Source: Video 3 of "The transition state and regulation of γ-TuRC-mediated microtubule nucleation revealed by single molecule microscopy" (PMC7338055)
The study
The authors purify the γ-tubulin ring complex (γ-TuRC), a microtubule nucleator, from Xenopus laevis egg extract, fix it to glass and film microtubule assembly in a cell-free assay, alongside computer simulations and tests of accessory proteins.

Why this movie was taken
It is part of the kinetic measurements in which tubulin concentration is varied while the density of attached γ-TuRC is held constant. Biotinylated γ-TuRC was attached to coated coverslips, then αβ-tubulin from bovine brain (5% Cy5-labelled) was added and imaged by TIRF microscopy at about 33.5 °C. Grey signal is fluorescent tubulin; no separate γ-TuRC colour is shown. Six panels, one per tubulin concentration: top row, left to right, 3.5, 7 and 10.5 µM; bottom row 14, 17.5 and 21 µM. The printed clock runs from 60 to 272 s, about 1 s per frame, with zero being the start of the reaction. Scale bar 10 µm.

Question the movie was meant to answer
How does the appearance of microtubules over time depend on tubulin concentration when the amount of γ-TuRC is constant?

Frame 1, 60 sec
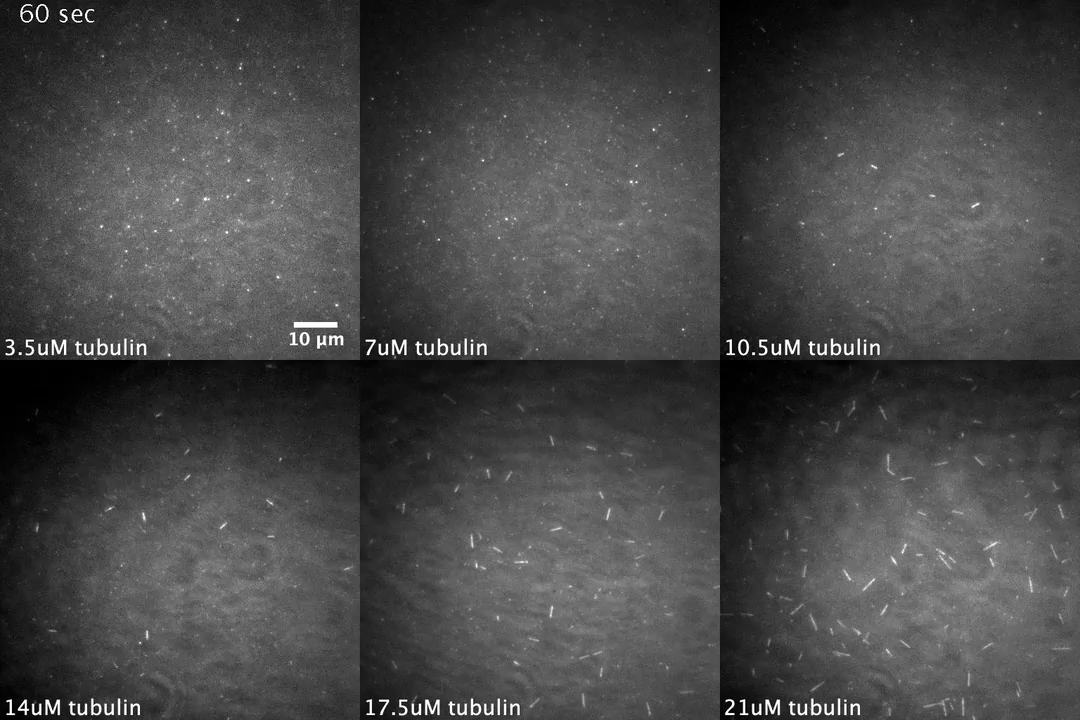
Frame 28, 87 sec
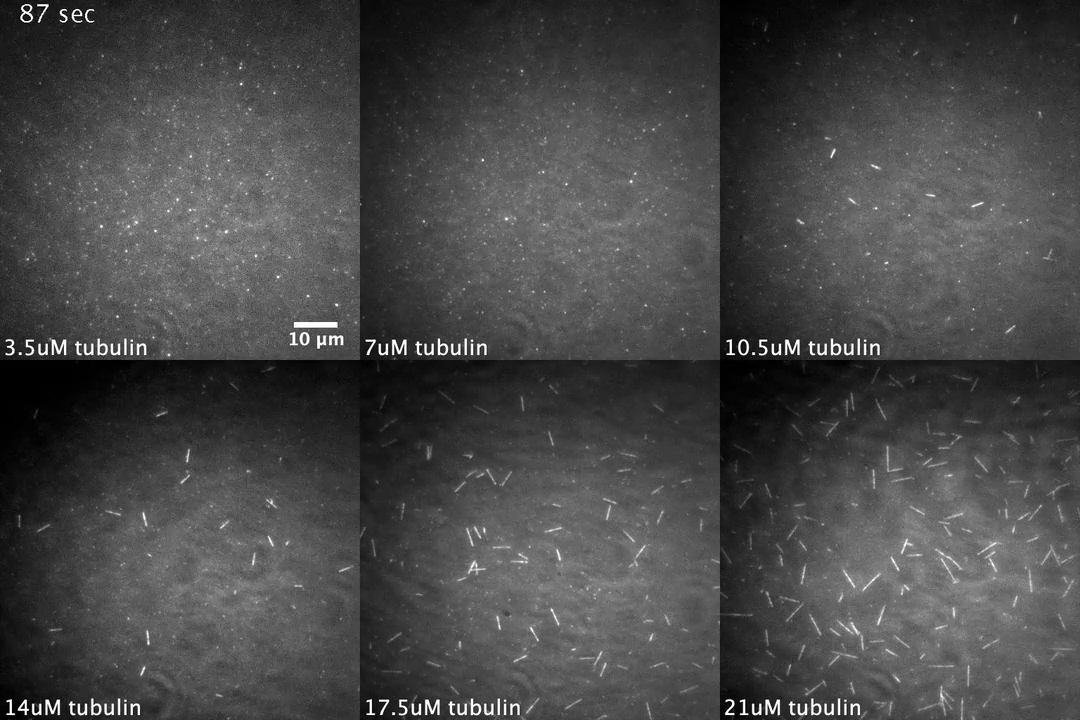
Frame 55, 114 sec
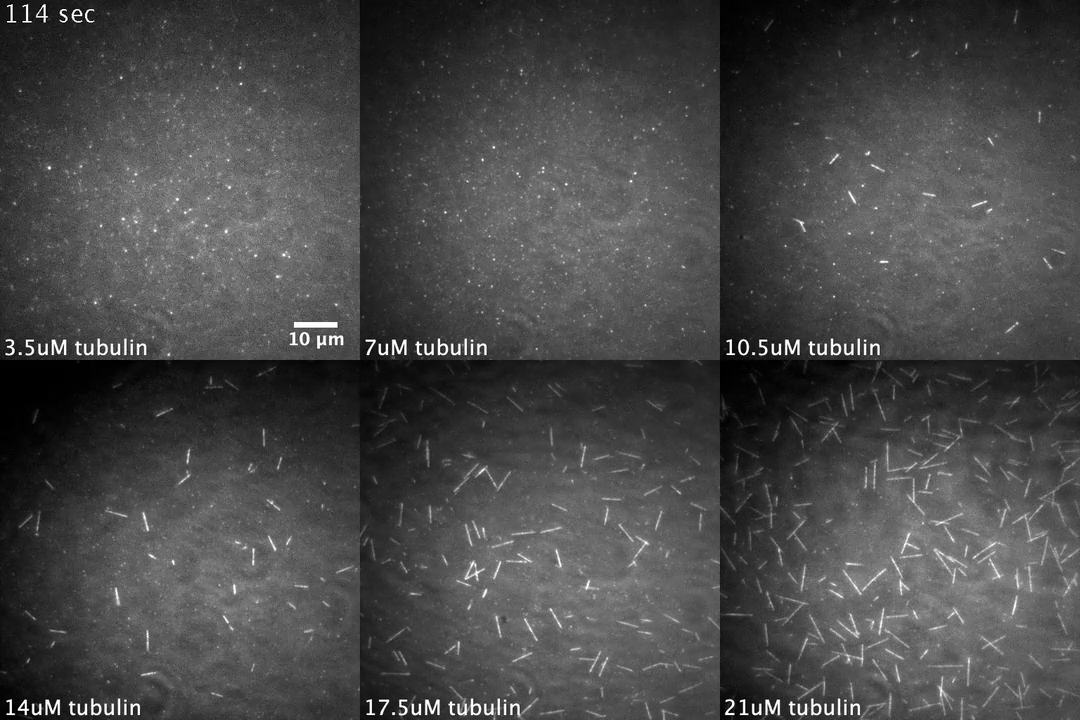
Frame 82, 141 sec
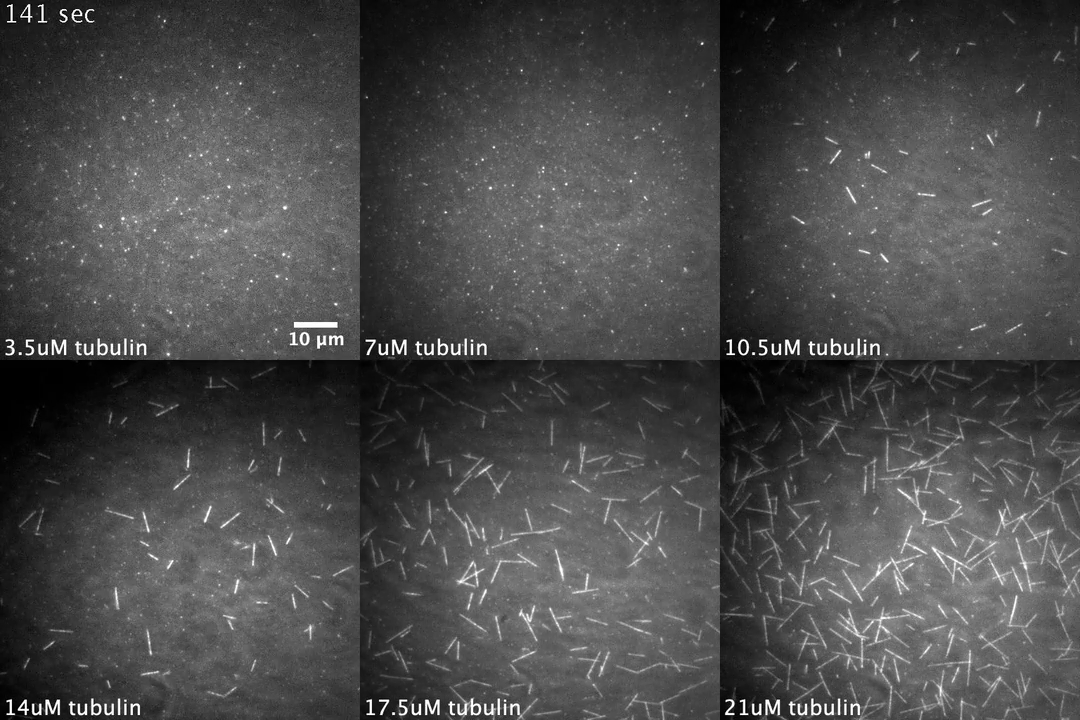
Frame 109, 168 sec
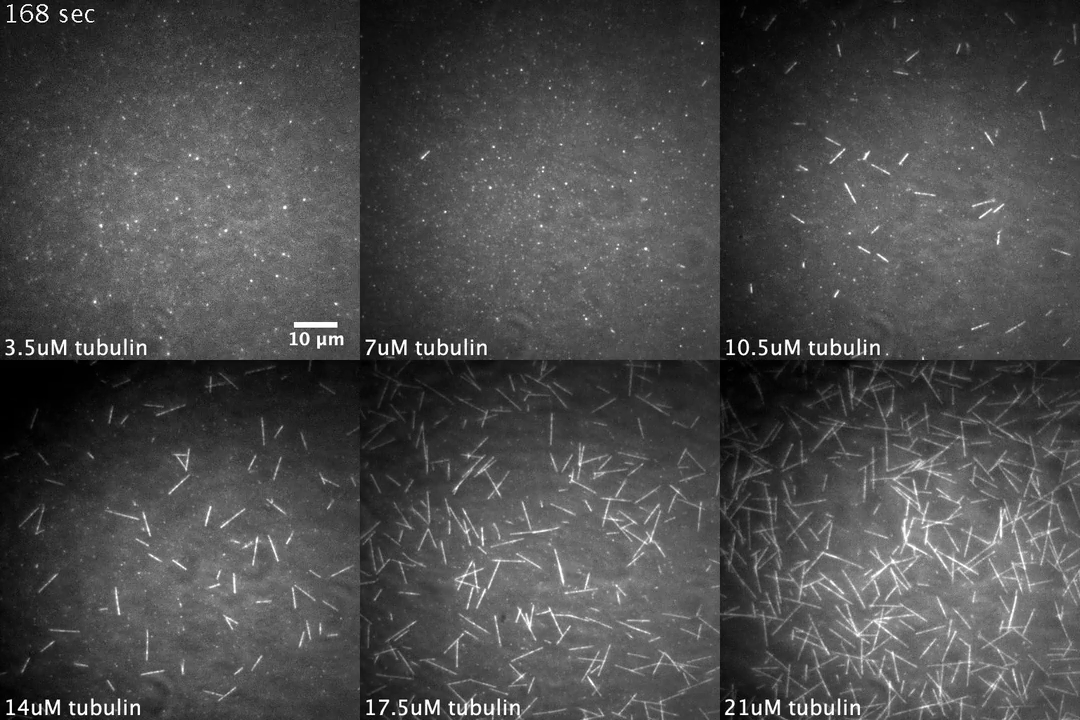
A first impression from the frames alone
Oldest filaments trace back to almost time zero, even at 7 µM, where polymer first shows at about 130 s. The frames show rods about 2 µm long at 7 µM on first clear view (about 130 s and 147-151 s). At 10.5 µM, filaments of about 5 µm appear suddenly at 208 and 240 s, and at 21 µM the longest is about 4 µm at 60 s. Dividing by the growth speeds in my notes (about 1.0, 1.5 and 3.6 µm/min) puts their births at roughly 10-30 s, 8-40 s and at or slightly before zero. The long apparent lag at 7 µM may therefore be partly slow growth plus tilting out of the TIRF layer, not waiting at the barrier. Standing counts at 7 µM (about six at 168 s, still six at 222 s, eight at 272 s) hint at a small early group followed by sparse nucleation, possibly from a few pre-activated rings. Numbers are very small and lengths are rough.

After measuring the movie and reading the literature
Some microtubules start earlier than they appear
At low tubulin, two of ten microtubules trace back to the first 40 seconds and the rest start later; slow growth, and probably tilting off the glass, delays their appearance, and the authors' published counts already use traced-back start times.

A microtubule that starts on a glass-bound γ-TuRC is not seen as a rod until it outgrows the blur limit and lies in the thin TIRF layer. The first reader proposed that the oldest filaments date almost to time zero, even at 7 µM, and that a few pre-activated rings might fire first.

Back-dating to near zero holds for 2 of 10 traced filaments at 7 µM (range 1-3 for plausible growth speeds). Filament A appears at about 150 s already 1.4-1.85 µm long; its late growth points to 6 s and its whole trace to 33 s. J, a transient rod, points to about 16 s at an assumed speed. The others date to about 44-123 s and about 190-215 s. Base spots for C, D and E first stand out from random positions at 80-110 s, direct evidence that at least these three did not start near zero. At 10.5 µM, K appears in one frame at about 5.5 µm and dates to 27-52 s; M dates to about 74 s. At 21 µM the four longest rods date to within about 10 s of zero.

Slow growth explains most of the delay: at 1.11 µm/min, 0.8 µm takes 43 s. Tilt is inferred for A, J, K and M and was not tested; A's rapid early lengthening could instead be a burst. B, C and D lengthen gradually and need no tilt.

A special early group is not supported but not excluded. At 10.5 µM, 18 of 43 and 13 of 49 births precede 40 s, as expected. Against this reading, a gap at 7 µM has p=0.034 or 0.15, and Video 7 gives 3 of 5 before 40 s by own slopes (p=0.029), though 1 of 6 at 1.11 µm/min.

The barrier remains: blunt seeds at 7 µM assemble almost at once, while γ-TuRC gave about ten traced microtubules. The paper's single-parameter simulation already rises from time zero at 7 µM.

The source makes the correction itself: Methods estimate unseen start times from length and growth speed, and Figure 2C plots them. Human γTuRC counts also rise linearly, though recorded from 2 min (PMC7280788).

Verdict: true of a minority of filaments at 7 µM, mostly ordinary, already handled in the source. Imaging from mixing with deeper illumination and many more filaments would be needed to test the tilt and the two-group idea.

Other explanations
1. Small pre-activated early group (about 8%). For: gap p=0.034; Video 7 own slopes 3 of 5 before 40 s (p=0.029), 3 of 6 at 0.9-1.0 µm/min (p=0.051); published 7 µM curve looks flat about 80-170 s. Against: 2 of 10 before 40 s in the main movie; Video 7 gives 1 of 6 at 1.11; 18 of 43 and 13 of 49 at 10.5 µM as expected; two Video 7 own-slope births are negative (-10, -22 s), so those slopes are probably too shallow; base spots of C, D, E absent at 66 s.

2. Free or landing microtubules (about 8%; plausible for J and M, which leave within seconds). Against: no growing rods by eye without γ-TuRC at 7 or 10.5 µM; K grows from one end; A's base is fixed (end SD 0.5 px).

3. Genuine barrier waiting explains everything. For: C, D and E bases are dark until 80-110 s, so part of the delay is real waiting. Against as the whole story: A and K are micrometres long at first view.

4. Growth burst rather than tilt in A: not excluded.

5. Splice or display artefact: no duplicate frames.

6. Negative births at 21 µM as growth before the clock: zero is placement at 33.5 °C after mixing; at 4.6 µm/min the same rods give +4 to +8 s.

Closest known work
PMC7338055 (source, opened): same experiment and same back-dating, plotted in Fig 2C. PMC7280788 (human γTuRC, passages opened): microtubule number rises linearly, read as constant nucleation probability; its time zero is 2 min after warming, so it does not test early births. Left as new: only a note that A, J, K and M appear abruptly, and an untested hint of two groups at 7 µM. PMC9859039, PMC9930161 and PMC10940162 seen as search results only.

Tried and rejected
Automatic rod detection at 7 µM, 3.5 µM and in Video 4: unspecific (specks, labels, scale bar), so filaments were chosen by eye. First K fit: box clipped the filament and hid growth; replaced by a kymograph. My earlier statement that B, C, D and E all sit as base spots before the rod was by eye only; tested in a check and narrowed (C, D, E spots begin at 80-110 s). My earlier statement of no early peak at 10.5 µM was too strong: the 0-20 s bin holds 10 of 43 at 130 s but 5 of 49 at 160 s. End of a check failed; redone in checks.

